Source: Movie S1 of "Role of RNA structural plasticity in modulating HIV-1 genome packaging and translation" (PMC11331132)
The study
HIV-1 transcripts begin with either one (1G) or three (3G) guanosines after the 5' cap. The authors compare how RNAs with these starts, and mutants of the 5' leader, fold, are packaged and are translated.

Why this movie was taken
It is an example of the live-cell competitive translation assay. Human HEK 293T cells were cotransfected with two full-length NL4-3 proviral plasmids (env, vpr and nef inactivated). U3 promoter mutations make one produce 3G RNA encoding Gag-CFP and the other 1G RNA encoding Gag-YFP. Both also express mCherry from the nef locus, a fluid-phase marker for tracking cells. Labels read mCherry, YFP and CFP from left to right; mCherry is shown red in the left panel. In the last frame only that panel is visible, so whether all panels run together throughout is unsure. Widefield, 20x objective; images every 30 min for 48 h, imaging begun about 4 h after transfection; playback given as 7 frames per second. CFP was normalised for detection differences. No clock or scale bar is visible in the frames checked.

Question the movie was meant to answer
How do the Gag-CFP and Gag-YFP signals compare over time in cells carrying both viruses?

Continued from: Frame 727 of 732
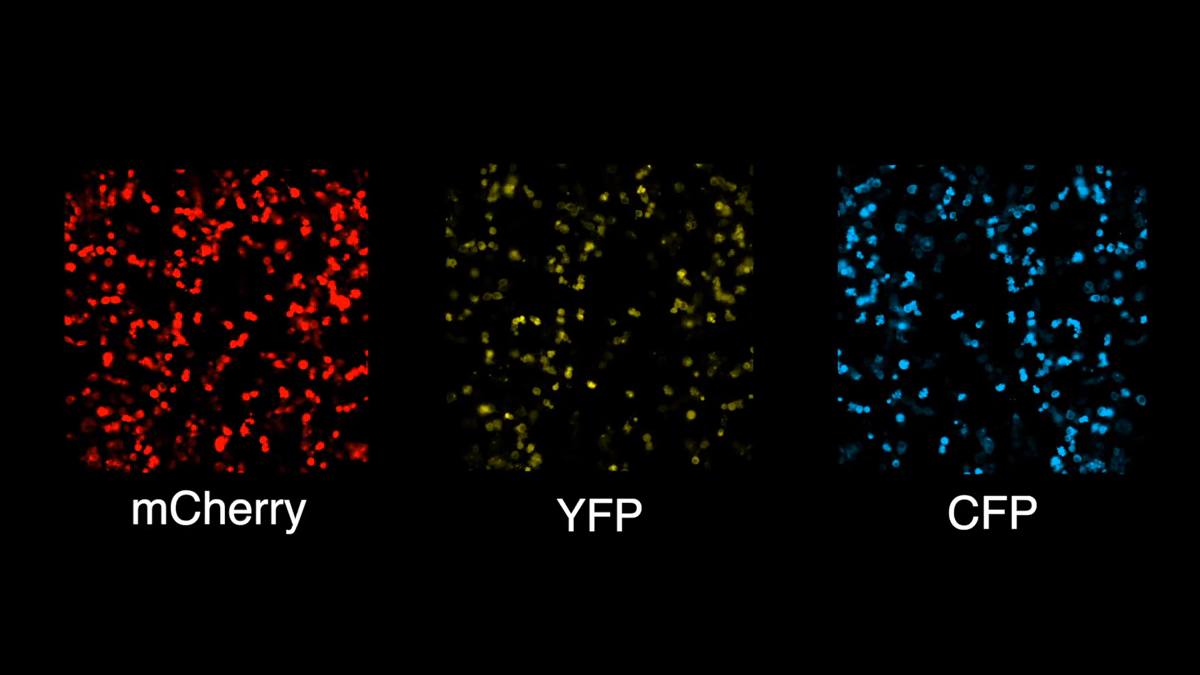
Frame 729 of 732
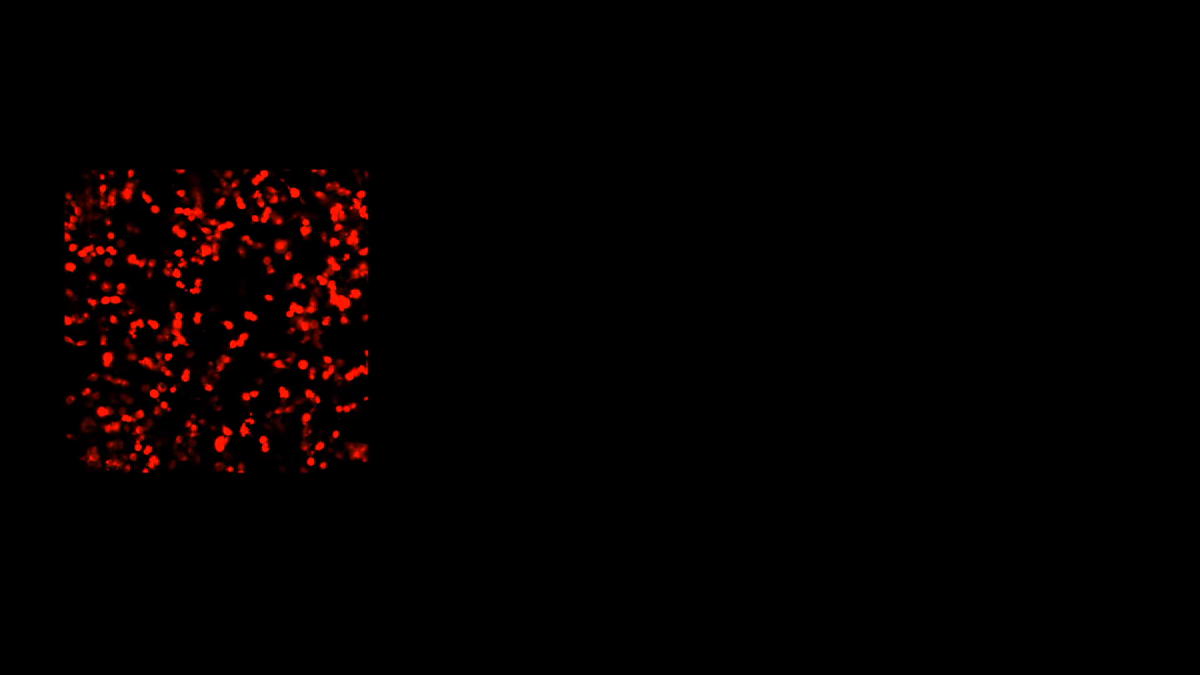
The expressing cells cannot be followed further here: the mCherry panel still holds its last image, so its unchanged pattern is no evidence that the cells stopped switching on, brightening or dying. The last image shows most expressing cells still retaining this soluble protein, so there is no sign of mass rupture.

Gag-YFP and Gag-CFP have not been lost biologically. Both panels go black at once, along with all the labels, so those clips have ended. Nor would cells be expected to clear two stable Gag pools in one step while keeping mCherry; the earliest damaged cells lost mCherry while some Gag lingered.

The final readable comparison therefore remains the previous one: both Gags in largely the same cells, CFP about twofold brighter on the display, consistent with better 3G translation without exclusion of 1G. The Gag clips end first because they run ahead of mCherry, by up to one 30-minute image, and the two Gag panels stay in step with each other. This offset makes Gag appear slightly early, so it cannot create the mCherry-to-Gag delays seen before; if anything it shortens them.

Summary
Two competing proviruses share each HEK 293T cell's transcription, export and translation machinery. Their unspliced 3G and 1G RNAs yield Gag-CFP and Gag-YFP, and mCherry comes from the nef locus. Times spread 48 h of imaging (97 images, about 7.5 frames each) over the file and add 4 h after transfection.

No Gag was detectable at frame 1. The first cell lit up at about 13 h, and by about 18 h (frame 217) scattered cells had switched on, brightening steeply, consistent with Tat feedback. From about 24 h (309) to 40 h (555), more cells started and existing expressers brightened. mCherry often became visible before Gag, which formed rings around dark centres, fitting a cytosolic and membrane pool excluded from the nucleus. Both Gags accumulated in largely the same cells.

Cells were lost from about 18 h onward, and rounding and lobing became conspicuous after 40 h. Accumulation slowed but all three reporters were still creeping up at about 51 h (719), so no true plateau was reached. The Gag panels' disappearance at frame 729 is the end of their clips, not protein loss.

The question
Largely answered for direction. In cells carrying both viruses, Gag-CFP and Gag-YFP rise together and persist together; neither visibly excludes or replaces the other. Gag-CFP is brighter in at least 96% of co-expressing cells, with a median ratio that stays at 2.1 to 2.4 from frame 277 to 719 (the CFP panel is left-right mirrored). So the balance is set early and hardly drifts.

The companion movies show that this follows the RNA, not just the tag. With tags swapped (Movie S2: 1G-CFP, 3G-YFP) the ratio falls to about 0.25 to 0.37, and with 1G on both (Movie S3) it is about 0.54 to 0.76. Both shifts favour the 3G partner. If display scaling is shared, the two swapped movies together suggest a roughly 2.5-fold advantage for 3G. Other work found about 1.5-fold more intracellular Gag from a 3G-only than a 1G-only vector expressed separately (PMC11998490).

The size remains uncertain: display scaling may differ between movies, RNA abundance and plasmid dose are not shown, and accumulated protein is not translation rate. Intensity traces from the raw images and per-cell RNA counts would be needed.

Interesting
1. mCherry often appears before Gag: after correcting for panels slightly out of step, Gag-CFP becomes detectable a median of about 2 h after mCherry. At matched mCherry brightness, cells that have expressed for 5 h or more hold two to three times the Gag-CFP of cells that have just started, and the same trend appears in the stronger Gag of both companion movies. This supports a real delay, perhaps early spliced messages before Rev-dependent export, although slower or dimmer expressers could differ in other ways. Confidence is moderate for the order, low for the cause. Test: calibrated onset times with Rev inhibited or supplied early.

2. Gag-YFP shows compact bright spots in some cells around frame 309, while Gag-CFP looks smoother. YFP spots also appear in the companion movies, whether YFP marks 3G or 1G Gag, so they probably reflect the YFP label, its detection or sharper display rather than separate 1G and 3G pools. Confidence is moderate. Test: image both tags by matched high-resolution TIRF.

3. Cells are lost in two ways. Several early expressers lose mCherry within about one image while speckled Gag remains and fades over hours, fitting membrane rupture with assembled Gag left behind. Several later cells vanish with both Gags, fitting detachment; others become lobed but keep mCherry. Env, vpr and nef are inactivated, so their products need not drive this; wild-type protease made by HIV-1 Gag-Pol was strongly toxic in related HEK293FT cells (PMC13255789), but whether it acts here is unknown. Confidence is moderate for damage, low for cause. Test: caspase and membrane-permeability dyes, a protease inhibitor, and Gag-null and mock-transfected controls.

